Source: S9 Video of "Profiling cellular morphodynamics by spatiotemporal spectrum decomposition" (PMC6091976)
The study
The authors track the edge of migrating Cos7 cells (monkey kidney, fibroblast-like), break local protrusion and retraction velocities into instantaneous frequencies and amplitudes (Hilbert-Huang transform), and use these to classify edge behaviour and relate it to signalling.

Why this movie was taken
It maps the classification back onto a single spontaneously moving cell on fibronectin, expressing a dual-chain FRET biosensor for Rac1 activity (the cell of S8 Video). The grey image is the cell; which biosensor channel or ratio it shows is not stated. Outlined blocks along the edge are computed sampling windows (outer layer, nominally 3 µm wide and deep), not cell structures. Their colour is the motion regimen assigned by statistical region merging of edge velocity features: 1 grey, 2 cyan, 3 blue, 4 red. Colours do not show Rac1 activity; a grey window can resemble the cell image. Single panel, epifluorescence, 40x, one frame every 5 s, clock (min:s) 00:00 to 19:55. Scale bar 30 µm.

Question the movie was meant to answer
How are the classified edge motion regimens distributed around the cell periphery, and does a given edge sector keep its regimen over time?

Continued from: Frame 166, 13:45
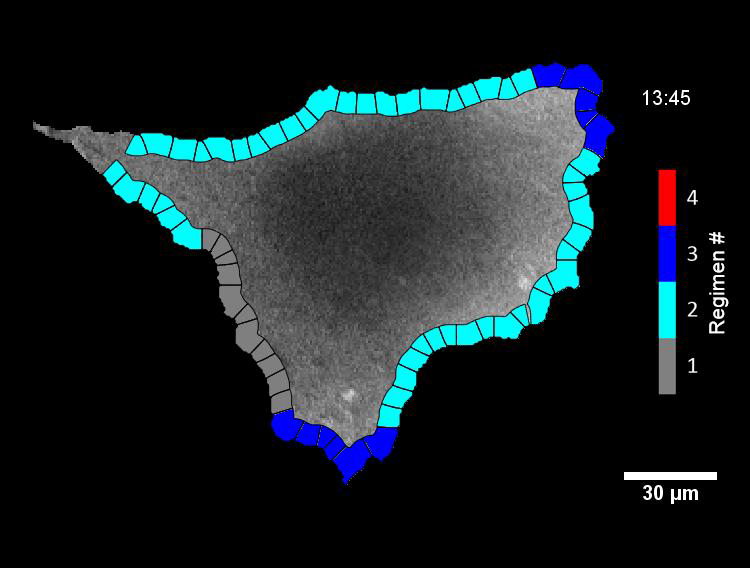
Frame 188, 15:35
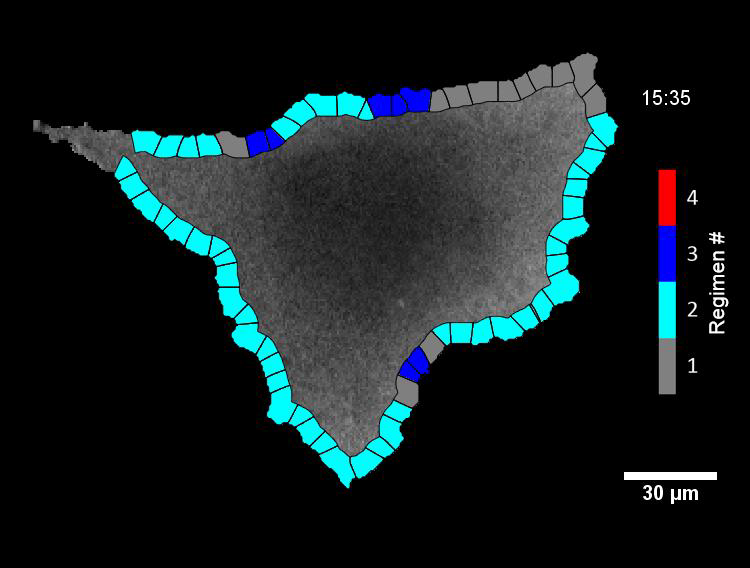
The cell calms its two active corners, so regimen 2 surrounds most of it by 15:00. At the lower corner, regimen 4 grows from one window to cover the tip by about 14:35–14:40, then yields to 3 and, at 15:35, to 2, while the wedge barely changes. Here, unlike at the earlier swing of this corner, the 4–3–2 order has no matching motion.

The broad corner raises its upper tip by about 2–3 µm and fills the notch below it between 14:40 and 15:00, probably through branched actin, as regimen 3 disappears. The upper-flank shoulder throws out a short point of about 5 µm around 15:00 and withdraws it within 15 s, perhaps for lack of adhesion; regimen 3 covers the site only afterwards. From 15:10 a nested patch of 3, 4 and 1 marks the middle of the corner-to-bulge margin, where the edge advances 1–2 µm and then jumps up to 3 µm at 15:35.

At 15:35, within a single 5 s step, the rest of the lower flank switches from regimen 1 to 2, while the upper flank's far half and the corner tip adopt 1. Neither edge moves much, so reclassification is likely and regimen 1 is not the only label for a quiet edge. The internal bright spots fade by 14:40, consistent with short-lived vesicles or a focus change.

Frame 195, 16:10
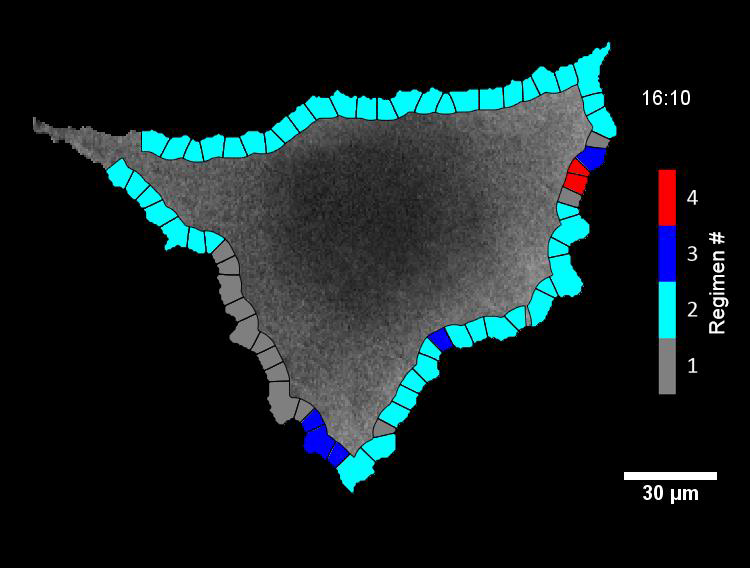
The cell concentrates its visible motion in its corners, while the two flanks return to their usual labels. The broad corner sends out a tapered spike about 6 µm long, which appears by 15:50 and persists in regimen 2. Bundled actin could drive it, although so sudden an appearance may partly mean that a thin process became detectable.

Both flank changes reported at 15:35 were brief. Regimen 1 returns to much of the lower flank by 15:40 and lasts, and regimen 2 reclaims the upper flank by 15:50, so reclassification is now the better explanation.

The lower corner bulges by 2–3 µm on its flank side, where regimen 4 holds one window until 15:50 and then becomes 3. On its other side the cell extends a small spur that broadens into a bump, all in regimen 2, probably through branched actin. The broad corner's outer notch instead shifts from 3 to 4, bordered by 1, with hardly any net movement, so regimen 4 again need not mean displacement.

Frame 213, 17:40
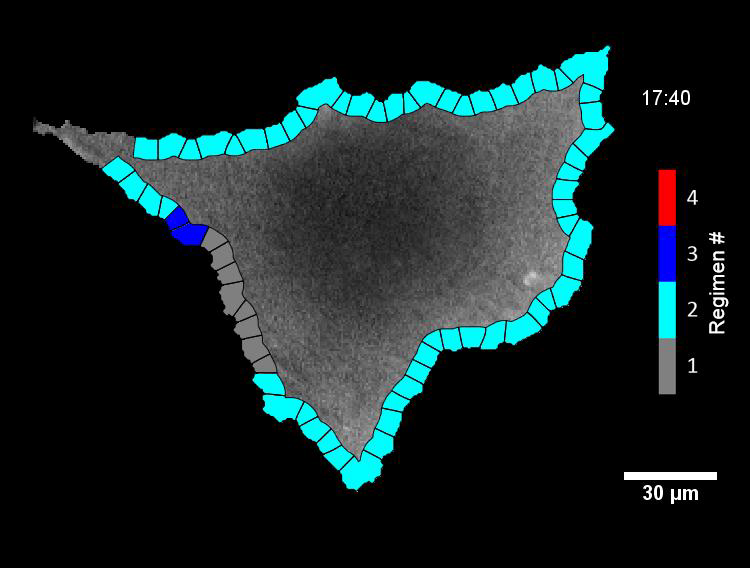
The cell raises Rac1 activity around its whole edge for about a minute while protruding at several sites. The edge FRET ratio climbs from about 0.18 at 16:10 to 0.25 by 16:55, stays high until 17:15 and falls back to 0.20 by 17:40, most strongly along the bulge, lower corner and broad corner. The display scale is constant, so this is a real rise in the ratio, and it outlasts the usual 5 s fluctuations. The centre follows weakly, so a measurement drift cannot be excluded.

Two points on the bulge merge by 16:40 as the recess between them fills by about 6 µm, probably through branched actin. The notch above retracts by 2–4 µm, beginning in regimen 4 and continuing through 1 to 2 by 16:55, consistent with tension between anchored ends. Regimen 2 now covers nearly the whole periphery, which is not quiescence.

The upper flank pushes out a shoulder about 5 µm high, in regimen 3 at first and then 2. The lower tip turns to 3 at 16:55 and 4 from 17:00 to 17:15, then flickers among 2, 3 and 4 before settling in 2 by 17:35, with little displacement. Regimen 1 keeps the quiet middle of the lower flank, while a bump nearer the process switches to 3 as it withdraws. A bright ring-like body appears behind the bulge by 17:25, perhaps a macropinosome.

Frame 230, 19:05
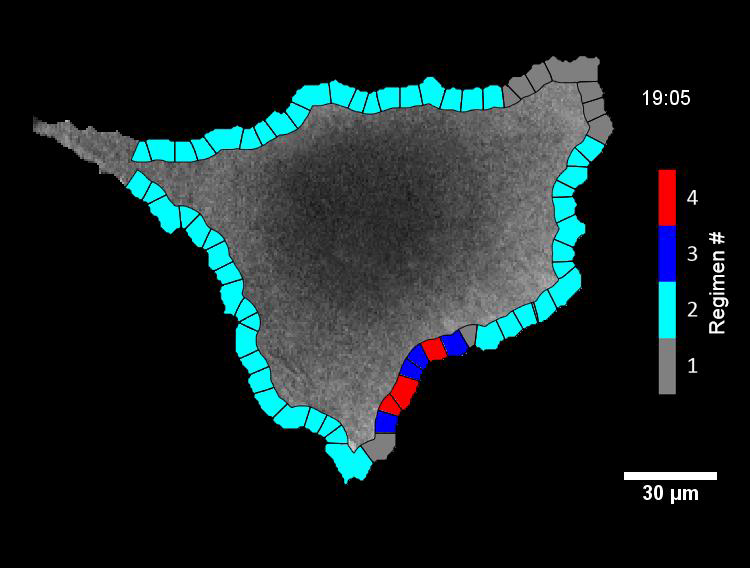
The cell pulls in its most exposed edges, probably because tension outweighs actin assembly where adhesion is weak. The broad corner loses its spike between 18:20 and 18:35 and becomes blunt about 3–4 µm further back, still in regimen 2. The lower side of the bulge draws in by about 3 µm, and a spur on the corner-to-bulge margin near the lower corner withdraws about 5 µm between 18:25 and 18:50, also in 2.

The upper-flank shoulder extends a small point toward the process by 18:20, which has withdrawn by 18:45. Regimen 3 covers the shoulder by 18:35, and from 18:50 to 19:00 regimen 4 is nested inside 3 and 1 there. The nesting may reflect a local focus of changeable motion, or simply region merging.

At 19:05 labels change in many sectors within one 5 s step: the shoulder goes to 2, the quiet lower flank from 1 to 2, the broad corner from 2 to 1, and regimens 4, 3 and 1 appear on the corner-to-bulge margin. None of these edges moves more than about a micrometre, so this resembles the reversible exchange at 15:35 and is probably reclassification. The ring-like body behind the bulge fades by 18:50, as a short-lived macropinosome might.

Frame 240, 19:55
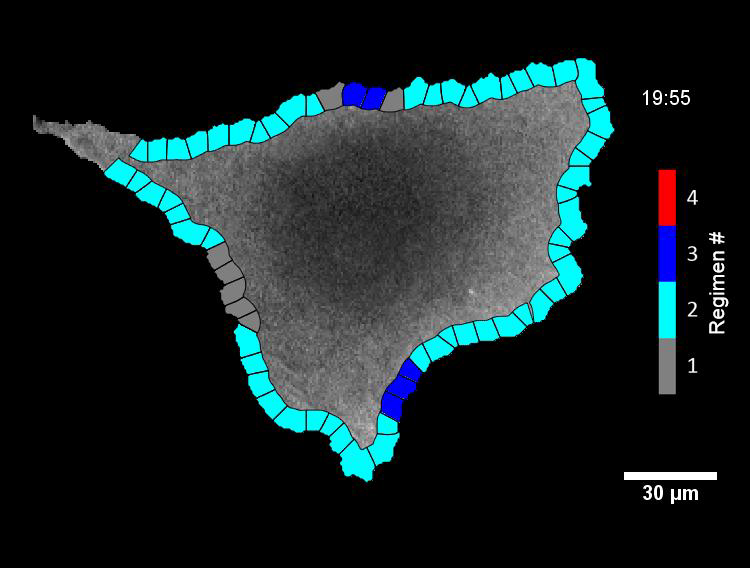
The cell ends the movie still remodelling a periphery mostly in regimen 2. Its upper-flank shoulder smooths out: the crest drops by 2–3 µm while the edge on its process side fills by about 3 µm, mainly in regimen 3 with some 1 from 19:20 and back in 2 by 19:55. Just beyond the crest, a short stretch that keeps 3 between 1s advances about 2 µm; nearer the broad corner the flank fills a recess by about 3 µm in 2. Contraction and branched actin assembly probably dominate at these neighbouring sites.

The lower tip draws in its flank side by about 3 µm, with regimen 3 there from 19:30 to about 19:50. The corner-to-bulge margin loses regimen 4 at once, passes through 2, then regains a short stretch of 3.

The 19:05 exchange reverses at 19:10, recurs at 19:15 and reverses again by 19:20, without matching motion, which confirms reclassification. Overall, regimens form neighbouring groups that can persist for minutes, but no sector keeps one permanently. Averaged over the movie, edges in 3 and 4 move about twice as fast as those in 1, with 2 between, so the numbers broadly rank speed; none reports direction, since each mixes protrusion and retraction.

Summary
This Cos7 cell remodels its edge locally while barely moving as a whole. In such cells, Rac1 drives branched actin through WAVE and Arp2/3 (PMC9481577), while integrin adhesion and actomyosin tension resist or reverse protrusion; only Rac1 activity is imaged here, since the grey signal matches the FRET map of the same cell. The cell starts as a polarised triangle with a thin process, regimen 4 on its broad corner, 3 along most of the opposite margin and 2 on both flanks (00:00).

It then sharpens its lower corner into a spike (04:55), swings it toward the lower flank (07:00) and back (07:30), and later fills it into a wedge (13:45). The upper flank fires a brief protrusion between 07:50 and 08:45. The lower flank becomes a mostly quiet regimen 1 sector by 09:40, which later shrinks. The corner-to-bulge margin repeatedly hollows and fills, losing regimen 3 by 13:05. Rac1 activity rises around the whole edge for about a minute (16:30–17:20). By 17:40 regimen 2 covers nearly the whole edge, yet corners and shoulders keep moving. The cell ends with its triangular shape and process preserved (19:55). Distances follow this movie's scale bar and may be about twofold too large.

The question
The movie answers this partly. Regimens form contiguous sectors, clearly at 00:00, 04:55 and 13:45. Regimen 2 fills about 60% of the edge over time, regimen 3 about a quarter, 1 roughly a tenth and 4 only about 3%. Regimen 2 usually holds the upper flank, regimen 3 held much of the corner-to-bulge margin until about 13:00, and regimen 1 held the middle of the lower flank from about 05:40, with interruptions. Regimen 4 is mostly brief and local.

Sectors keep a regimen for minutes, not permanently: the broad corner changes from 4 to 2 by 01:45, then varies. The numbers broadly rank speed, with edges in 3 and 4 about equally fast and twice as fast as those in 1, but none gives direction. Some switches lack matching motion and reverse within seconds (05:35, 15:35, 19:05, 19:15), windows fail at 07:35, and region merging favours contiguity. One cell cannot show whether this pattern is general.

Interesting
1. The cell keeps its corners and process in place for 20 minutes while edges between them hollow and fill (00:00, 13:45, 19:55). Stable adhesions could anchor contractile arcs. I am fairly sure of the pattern, less of the cause. Image paxillin and myosin II, then inhibit ROCK; the arcs should relax.

2. The upper flank extends a shoulder about 4 µm by 08:15 and withdraws it by 08:45; another point disappears within 15 s near 15:00. Protrusions may fail without maturing adhesions. The motion is clear, the explanation tentative. Image Arp2/3 and paxillin together and vary fibronectin density.

3. Rac1 activity is lower centrally and higher along the corners and margin opposite the process, where regimens 3 and 4 are common (edge ratio about 0.23, against 0.16 in regimen 1). Within any one sector, though, activity hardly differs between regimens, so this is mainly shared geography. In most sectors local activity tends to be highest some 10–70 s after the edge protrudes fastest and lowest about 40–50 s before, a weak correlation (about 0.25) suggesting that Rac1 follows protrusion more than it starts it. HT1080 cells also show Rac1 falling to a minimum at peak protrusion speed (PMC8942371). Confidence is modest, because cell thickness, biosensor distribution and edge geometry could contribute. Repeat with a binding-deficient sensor, then switch Rac1 on locally and time the edge.

